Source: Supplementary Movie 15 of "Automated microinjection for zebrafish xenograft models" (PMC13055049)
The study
The authors build a robot that injects dyes or human cancer cells into anaesthetised zebrafish larvae lying at random on an agarose plate, and test it at three injection sites in automated and semi-automated modes.

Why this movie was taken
It illustrates the semi-automated mode at the hindbrain ventricle. The larvae are mainly 2 days post-fertilization; the line is not stated for this movie. The needle carries human H3K27M-mutant diffuse midline glioma cells (SU-DIPG-XIII-P*). The cells are GFP-labelled, but no fluorescence view is described for this recording. It is a recording of the robot's touch screen: a central live camera image surrounded by buttons. A bottom camera (0.5x lens) is used to find larvae on the plate; a top camera (10x lens, switchable focus) gives the close view. In the semi-automated mode a manual interface lets the user move the needle, change focus, or start a programmed injection with an "m" button. The meaning of the number at top left and of the ZL/ZR readouts (mm) is not explained. Frame interval and scale are not given.

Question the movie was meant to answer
How do the needle, the larva and the injected material behave during a user-guided injection at the hindbrain ventricle?

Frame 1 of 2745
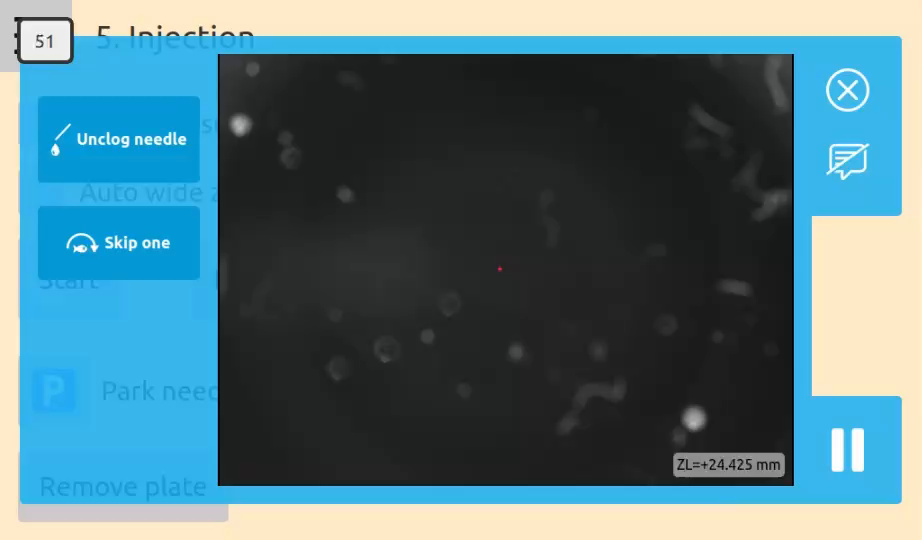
The system pairs a living host with a human tumour graft. The host is an anaesthetised zebrafish larva, mainly 2 days old, in which neuromuscular activity is suppressed while, in larvae of this age, the heart normally keeps beating. Its hindbrain ventricle is a cavity filled with cerebrospinal fluid, lined by neuroepithelium and covered dorsally by a very thin roof and skin, so a fine needle can enter with little brain tissue in its path. Larvae this young lack mature adaptive immunity, which is why human cells are generally tolerated. The graft is a suspension of H3K27M-mutant diffuse midline glioma cells; these tumours typically arise in the human brainstem, so the hindbrain is an anatomically relevant site. The experiment will probe whether the needle can pierce the roof, whether the larva stays still or yields under it, and whether the injected material stays in the ventricle.

At the start, injection has not visibly begun. No head, eye, yolk or needle can be recognised in the live view, only blurred rounded and rod-like objects. Their identity is unclear, and without fluorescence they cannot be called glioma cells. The larva's condition therefore cannot yet be judged.

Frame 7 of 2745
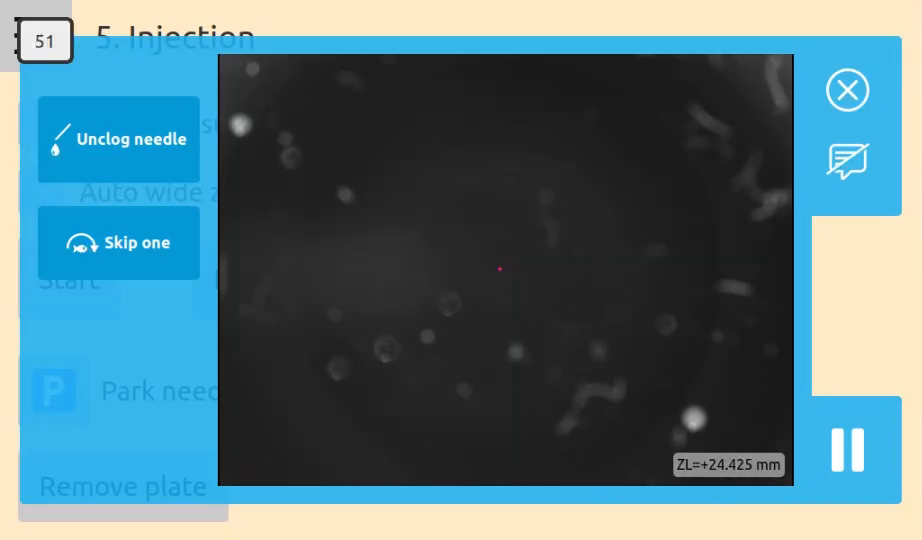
The xenograft has not visibly begun: over these few frames no larva or needle comes into view, and no cell suspension is seen being released. The rounded and rod-like objects keep their places and shapes, with no twitching, swimming or drift in fluid. Because none of them can be identified as a larva, this stillness is not evidence that the anaesthetic is working, and such a short interval would miss most spontaneous movements anyway. They are probably out-of-focus particles or fibres on the plate or in the optical path rather than anything living. The state of the host and the behaviour of the glioma cells therefore remain untested.

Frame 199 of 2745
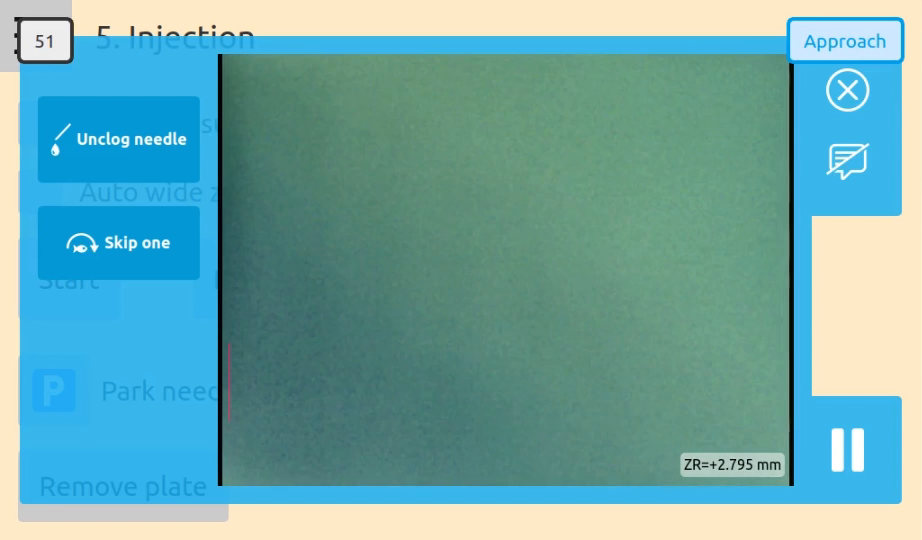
The host is now identifiable: a zebrafish larva lies on the agarose with a straight body, a large round yolk, a tapering yolk extension, and dark spots, probably melanophores, along the trunk. This anatomy fits about 2 days post-fertilization, when the embryo still feeds on yolk. The yolk bulges to one side of the body, so the larva lies on its side or obliquely; the hindbrain, behind the eye and dorsal to the yolk, is probably reachable from the flank rather than from straight above.

The larva keeps its position and posture while the medium film elsewhere on the agarose changes shape. That is consistent with anaesthesia, though a film of liquid hugging its body probably also holds it by surface tension. The heartbeat cannot be judged.

The needle then comes briefly into view during "Auto-position", away from the larva. Its tip bears a clear rounded cap, probably fluid held by surface tension, with dark material behind it that may be packed glioma cells; this is before any injection. As "Approach" starts, the close view becomes a defocused blur, so neither contact with the hindbrain nor cell delivery is visible.

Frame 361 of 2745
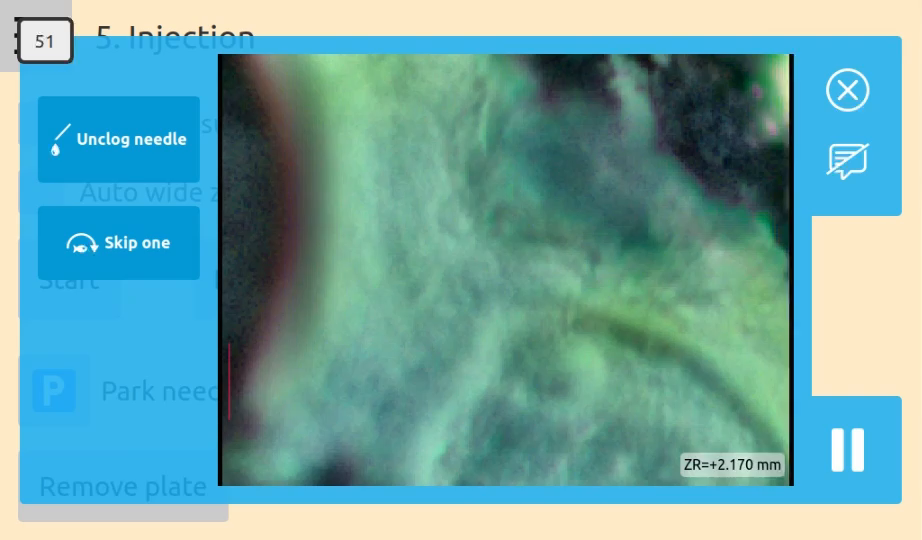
The larva's head comes into focus as the close-view focus travels down to it, so these changes reflect focus rather than tissue movement. A thin-walled, rounded structure with small internal folds resolves in the soft tissue and is probably the otic vesicle, the developing inner ear. Between days 2 and 3 its epithelium normally pushes projections inward to build the semicircular canals (PMC9458858), which would explain the folds.

The ear normally lies beside the hindbrain, so the target ventricle should be close by, though its cavity cannot be picked out. The large smooth dark curve is probably the margin of the pigmented eye, and the ragged black patch a group of melanophores. An ear seen in side profile would support the earlier reading that the larva lies on its side.

The vesicle then softens while the pigment sharpens, with no clear twitch or bend. No needle is recognisable, and neither puncture nor glioma cell release is visible.

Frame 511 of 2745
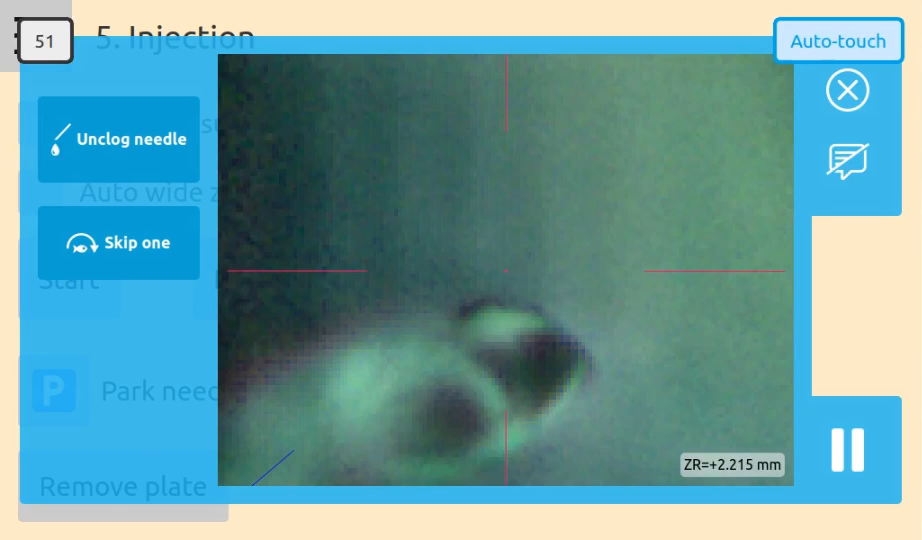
The host is now clearly a larva lying on its side. One large eye, the otic vesicle with its two otoliths and the pigmented yolk resolve together, confirming the ear and the eye margin. The targeting cross sits in the tissue between eye and ear, beside the hindbrain. The ventricle itself is not outlined, so this would be an approach through the side of the head.

The larva's eye, ear and yolk hold their arrangement while the illumination alternates, with no twitch or bend, consistent with anaesthesia; circulation cannot be judged.

The needle then comes into view, first in focus away from the larva, then as a blurred, oblique tip during an "Auto-touch" step that probably brings it toward the skin. The tissue behind is too defocused to show a dent, so contact and puncture are unproven. The dark patches in the tip could be glass edges, fluid boundaries or packed glioma cells; none is seen leaving it.

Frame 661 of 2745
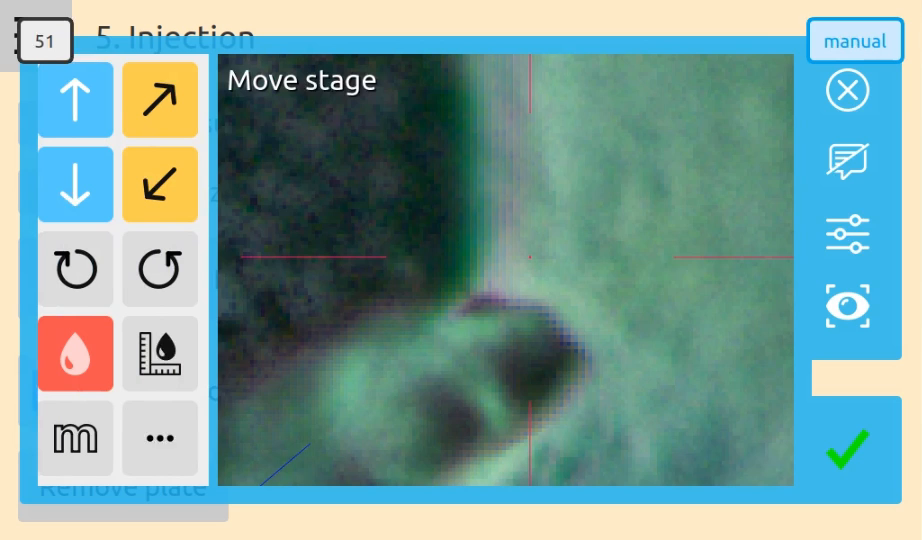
The needle is probably coming down to the larva's head, and the skin has not visibly been breached. The head tissue sharpens steadily as the ZR readout falls from +2.215 to +2.065 mm, while the tip stays in about the same place and just as blurred, as expected if needle and focal plane descend together.

The dark, smooth-edged body now resolving beside the tip is probably the eye; its pigmented epithelium would absorb the light. The paler, mottled tissue next to it is probably the side of the head near the hindbrain, though no ventricle is outlined.

The eye margin's apparent shift fits its blur narrowing rather than a push by the needle. No dent, recoil or twitch is visible, so first contact remains unproven. The dark patches stay inside the tip, with no sign of glioma cells leaving it. Control then passes to the user.

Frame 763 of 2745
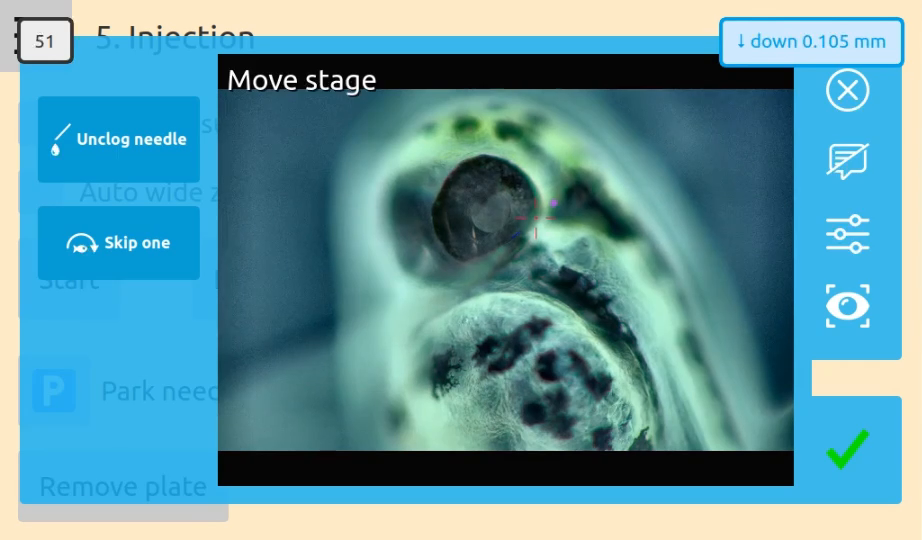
The larva's head is probably now being pressed by the needle, and may already be pierced. A programmed hindbrain step reports a downward move of 0.080 and then 0.105 mm, a depth that matters in so small a head. The needle crosses the lower eye margin as a faint oblique shaft, with its tip near the targeting cross between eye and ear.

During the second downward move the otic vesicle and its otoliths, sharp a moment before, are lost from view and a pale wedge of tissue appears between eye and ear, right beside the tip. Soft skin and brain indented by the needle could do this, but refocusing could also hide the ear, because the lens and yolk pigment sharpen at the same time. The eye looks smaller and closer to the cross, yet the yolk melanophores also draw together by about 15%, so this is mainly a change of magnification, not the head being pulled in. No sudden recoil marks the skin giving way, so entry into the ventricle is unproven.

The larva shows no active bend, consistent with anaesthesia. No glioma cells or ventricular swelling can be seen.

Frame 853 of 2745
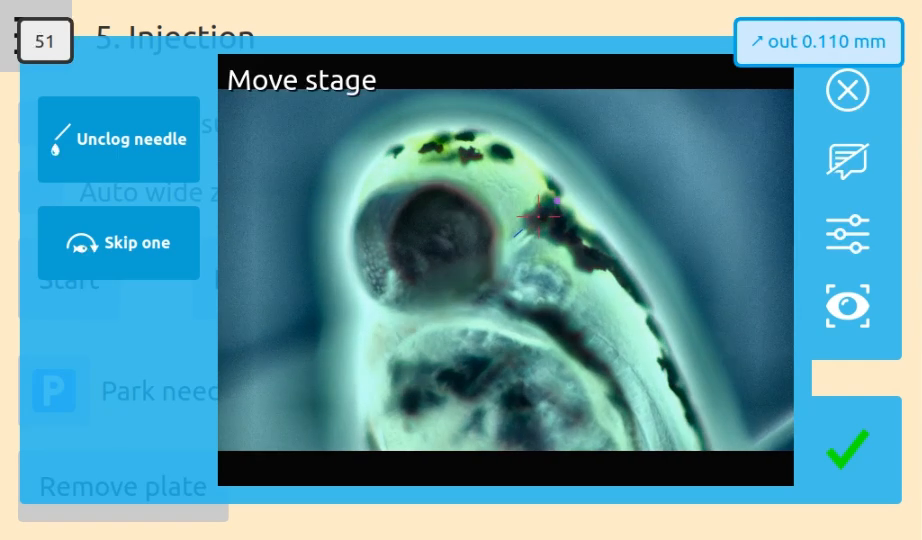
The needle is probably being driven into the head toward the hindbrain, although the puncture is not seen directly. The program reports an inward step of 0.080 mm, then 0.059 mm "up to edge", 0.016 mm further, and 0.110 mm out. The cross ends among dorsal melanophores above and behind the otic vesicle, where the hindbrain roof should be; the ventricle itself stays unoutlined.

The eye, ear and yolk shift mostly together relative to the cross, in two main steps, then nearly settle. That fits plate movement along the needle's path, with refocusing. The far eye now appears behind the near one, so the larva lies obliquely.

Fine bright streaks appear between eye and ear with the first inward step, as the ear comes back into view. They were not visible at the end of the downward move, and they run along the needle's axis, which fits skin drawn into folds around the needle, or the shaft itself, better than fixed anatomy. They remain after the backward step, probably a partial withdrawal, so the tissue has not visibly relaxed. No twitch, ventricular swelling or release of glioma cells is visible.

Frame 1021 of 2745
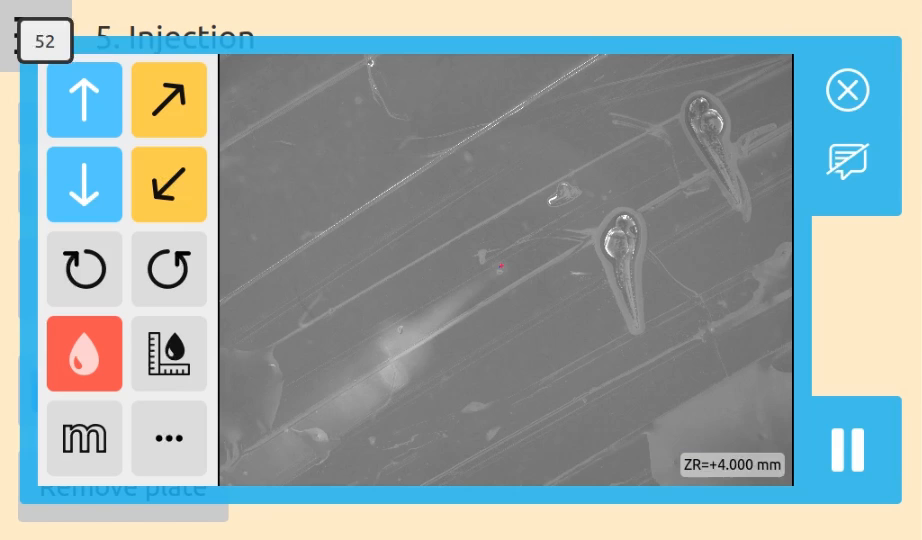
The glioma suspension becomes visible at the first larva's head as the first pulse (600 hPa, 90 ms) is logged. Within at most five frames, dozens of small, dark, rounded bodies fill the formerly smooth tissue between the eye and the dorsal melanophores, reaching forward from the target. Their sudden arrival, while the eye and its pigment stay put, identifies them as injected material, probably glioma cells, though no fluorescence confirms it. They are separate, about a tenth of the ear's width apart, and keep shifting until they settle after the second pulse.

Fluid injected through the hindbrain roof can fill the connected brain ventricles (PMC2791086), so a forward spread fits delivery into that cavity. The bodies could instead lie under the skin or in the liquid film over it, since depth is not resolved. After the second pulse some also move over the upper edge of the ear and outside the dorsal margin, so part of the dose is probably leaking.

The ear and melanophores keep their arrangement, with no ventricular bulge or twitch, and the streaks along the needle persist until it retracts. The needle tip still carries a rounded cap, as it did before the injection, so the cap is no evidence of delivery. The count rises from 51 to 52. The plate then moves on and two new larvae, straight and still in liquid films, replace the injected one.

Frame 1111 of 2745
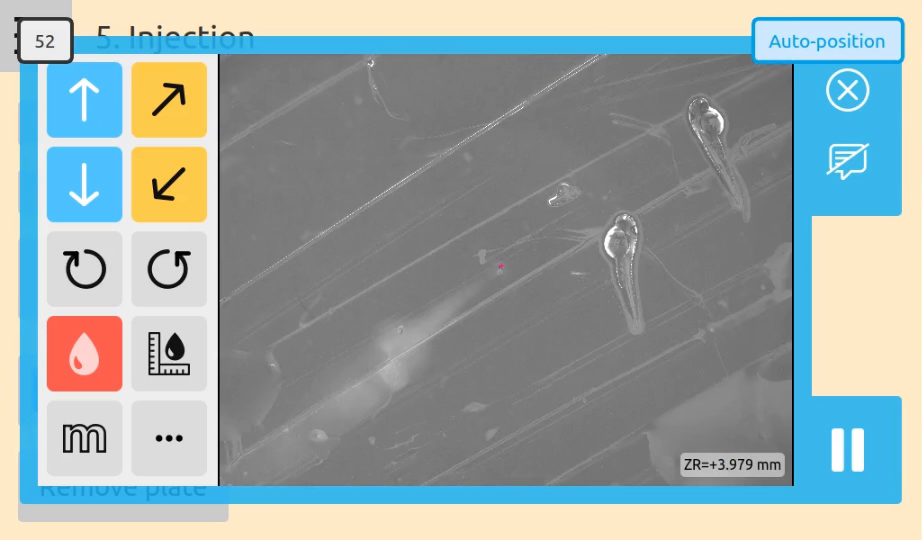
The system is between injections: the robot is selecting a host, and no glioma cells are visibly being delivered. The selected larva lies on its side with a rounded head, full yolk, slim yolk extension and straight tail. Its yolk outline and body axis are intact, with no leak or collapse, as expected of a host still living on its reserves. It resembles the nearer of the two larvae that came into view when the plate moved, so it is a second host rather than the one just injected. The hindbrain should lie behind the eye, dorsal to the yolk, though no ventricle can be resolved.

Neither larva bends or swims, consistent with continued anaesthesia, though heartbeat cannot be judged. The liquid margins around both look narrower by the end, especially at the heads; the films may be draining or evaporating, but changed lighting could also hide their edges.

"Auto-position" now appears, probably to bring the head under the needle. The larvae have barely moved, and no contact is visible.

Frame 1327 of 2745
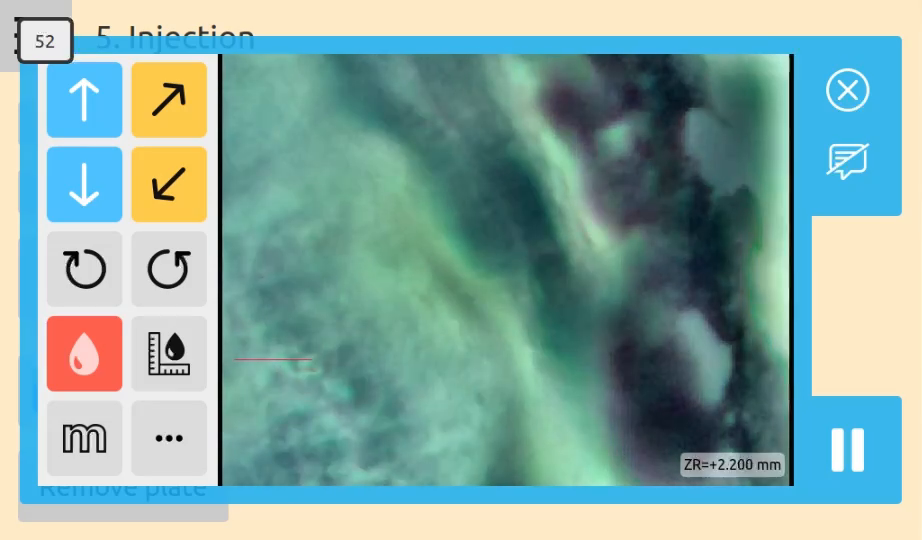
The robot has reached the second host's head, but injection has not visibly resumed. The needle first turns to a new angle away from the larva; its tip still bears a rounded cap with dark patches behind it, perhaps packed glioma cells. The view then passes to the head. As the focus descends, a large, thin-walled rounded compartment resolves with a small folded loop inside. It is probably the otic vesicle, since at this stage its epithelium normally folds inward to form the semicircular canals. The vesicle wall then softens while a ragged dark band with pale gaps sharpens beyond it. This band fits dorsal melanophores, flattened cells that spread unevenly, better than the smooth, continuous pigment of the eye.

Ear and pigment come into focus separately, so they probably lie at different depths, as expected in an obliquely lying larva. The paler tissue between them is probably the side of the hindbrain, though no ventricle is outlined.

The landmarks keep their arrangement, with no twitch or local dent, so the change is focus rather than tissue response. No needle is recognisable over the head and no glioma cells are seen leaving it.

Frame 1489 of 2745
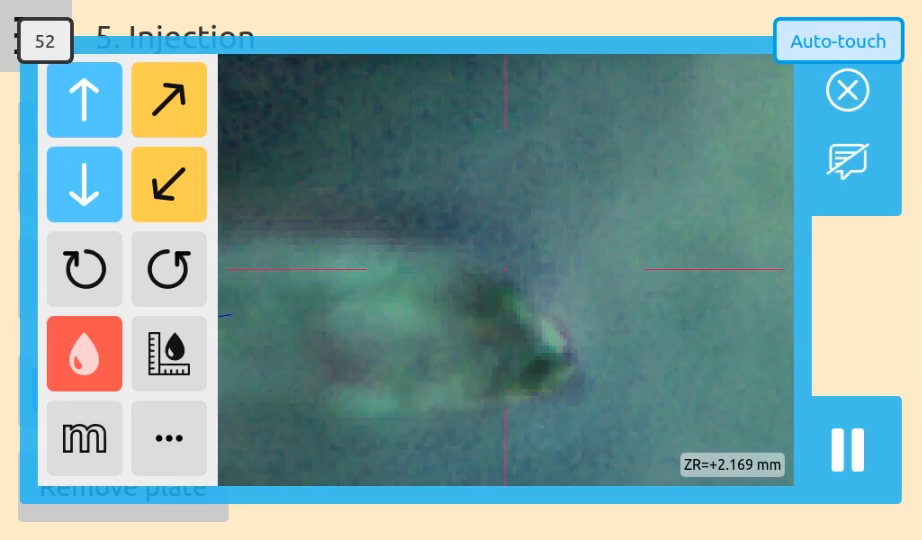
The second approach is still at the targeting stage, and no glioma cells are visibly being delivered. The selected larva lies on its side, with its eye, otic vesicle, yolk and dorsal melanophores now resolved together. This confirms the ear and pigment identifications and places the hindbrain between the ear and the dorsal pigment, though its ventricle is still not outlined.

With the focal plane near the needle, the shaft crosses the head between eye and yolk, its tip near the cross. When the ear and its otoliths sharpen again, the head outline widens without a local dent or twitch. The needle is probably above the tissue, and the similar narrowing I attributed to possible pressing in the first approach is better explained by focus.

The tip then appears sharp away from the larva, and "Auto-touch" shows it close up but blurred. Dark material remains inside, perhaps packed cells; contact and puncture are unproven. The round objects outside the larva cannot be identified as released cells.

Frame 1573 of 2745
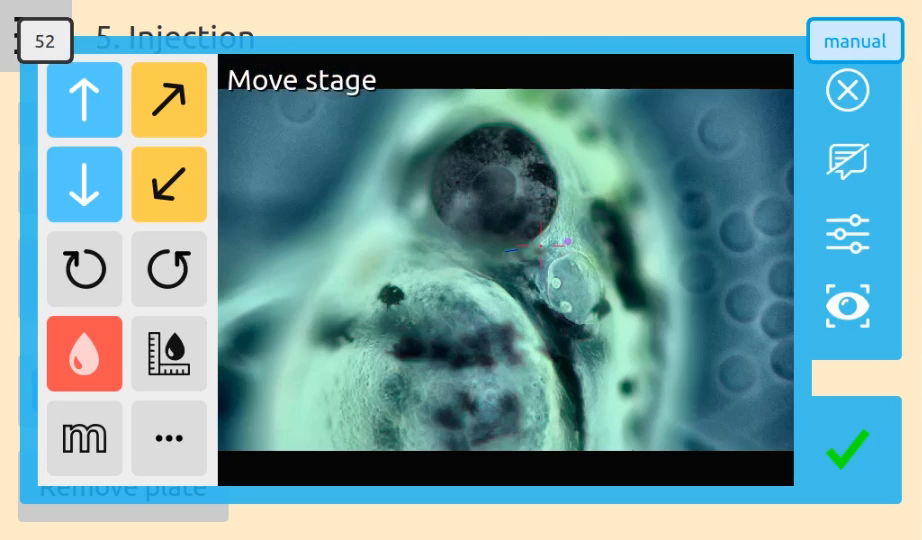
The needle has probably come down to the skin, or to the liquid film over it, at the side of the second larva's head, without visibly piercing it. During "Auto-touch", ZR falls from +2.169 to +2.069 mm. The tip stays in place while the pigmented eye margin and the mottled tissue beside it sharpen, as expected if needle and focal plane descend together. The mottling may be the surface epithelium or the tissue just beneath.

Just before or as control passes to the user, the dark pattern inside the tip rearranges, with a clearer pale gap. A fluid boundary shifting as the tip wets could do this, but so could refocusing; it is not evidence of glioma cells leaving.

The wider view shows an undistorted head, with a round eye and lens and an otic vesicle holding both otoliths, and no dent or twitch. The cross lies between eye and ear, so the larva probably still has to be moved to bring its hindbrain, which lies on the dorsal side, under the needle.

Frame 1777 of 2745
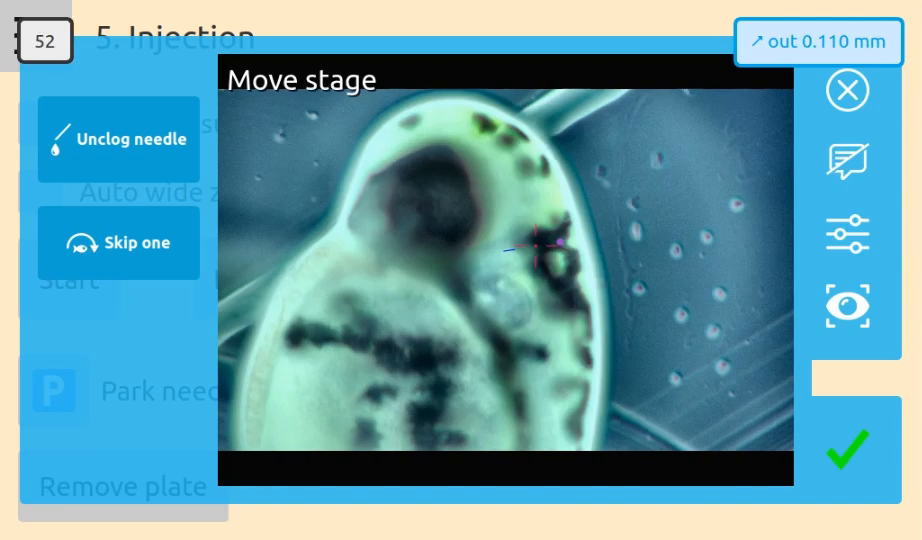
The needle has probably pressed into the side of the second larva's head and then been guided to its hindbrain roof, although piercing is still not seen directly. As the program reports 0.105 mm down, bright creases form between eye and ear and the otic vesicle's outline distorts right beside the target, a local change that fits soft skin buckling under the tip better than focus alone. The overall shrinkage of eye and yolk in the same step is only a change of magnification.

During the inward steps (2 × 0.080 mm, then 0.062 mm "up to edge"), the cross reaches the dorsal melanophores. The larva and marks on the agarose shift largely together, so this is mainly movement of the plate relative to the needle. The focal plane also deepens, with head outline and agarose sharpening while the near eye blurs.

Fine streaks run from the ear toward the target during the inward steps, as in the first larva. They are lost when the view defocuses at the "up to edge" step, before the 0.110 mm "out" step, so their fading is no sign that withdrawal relaxed the skin. Backing out could make room for glioma cells, but no pulse, ventricular swelling or active twitch is visible.

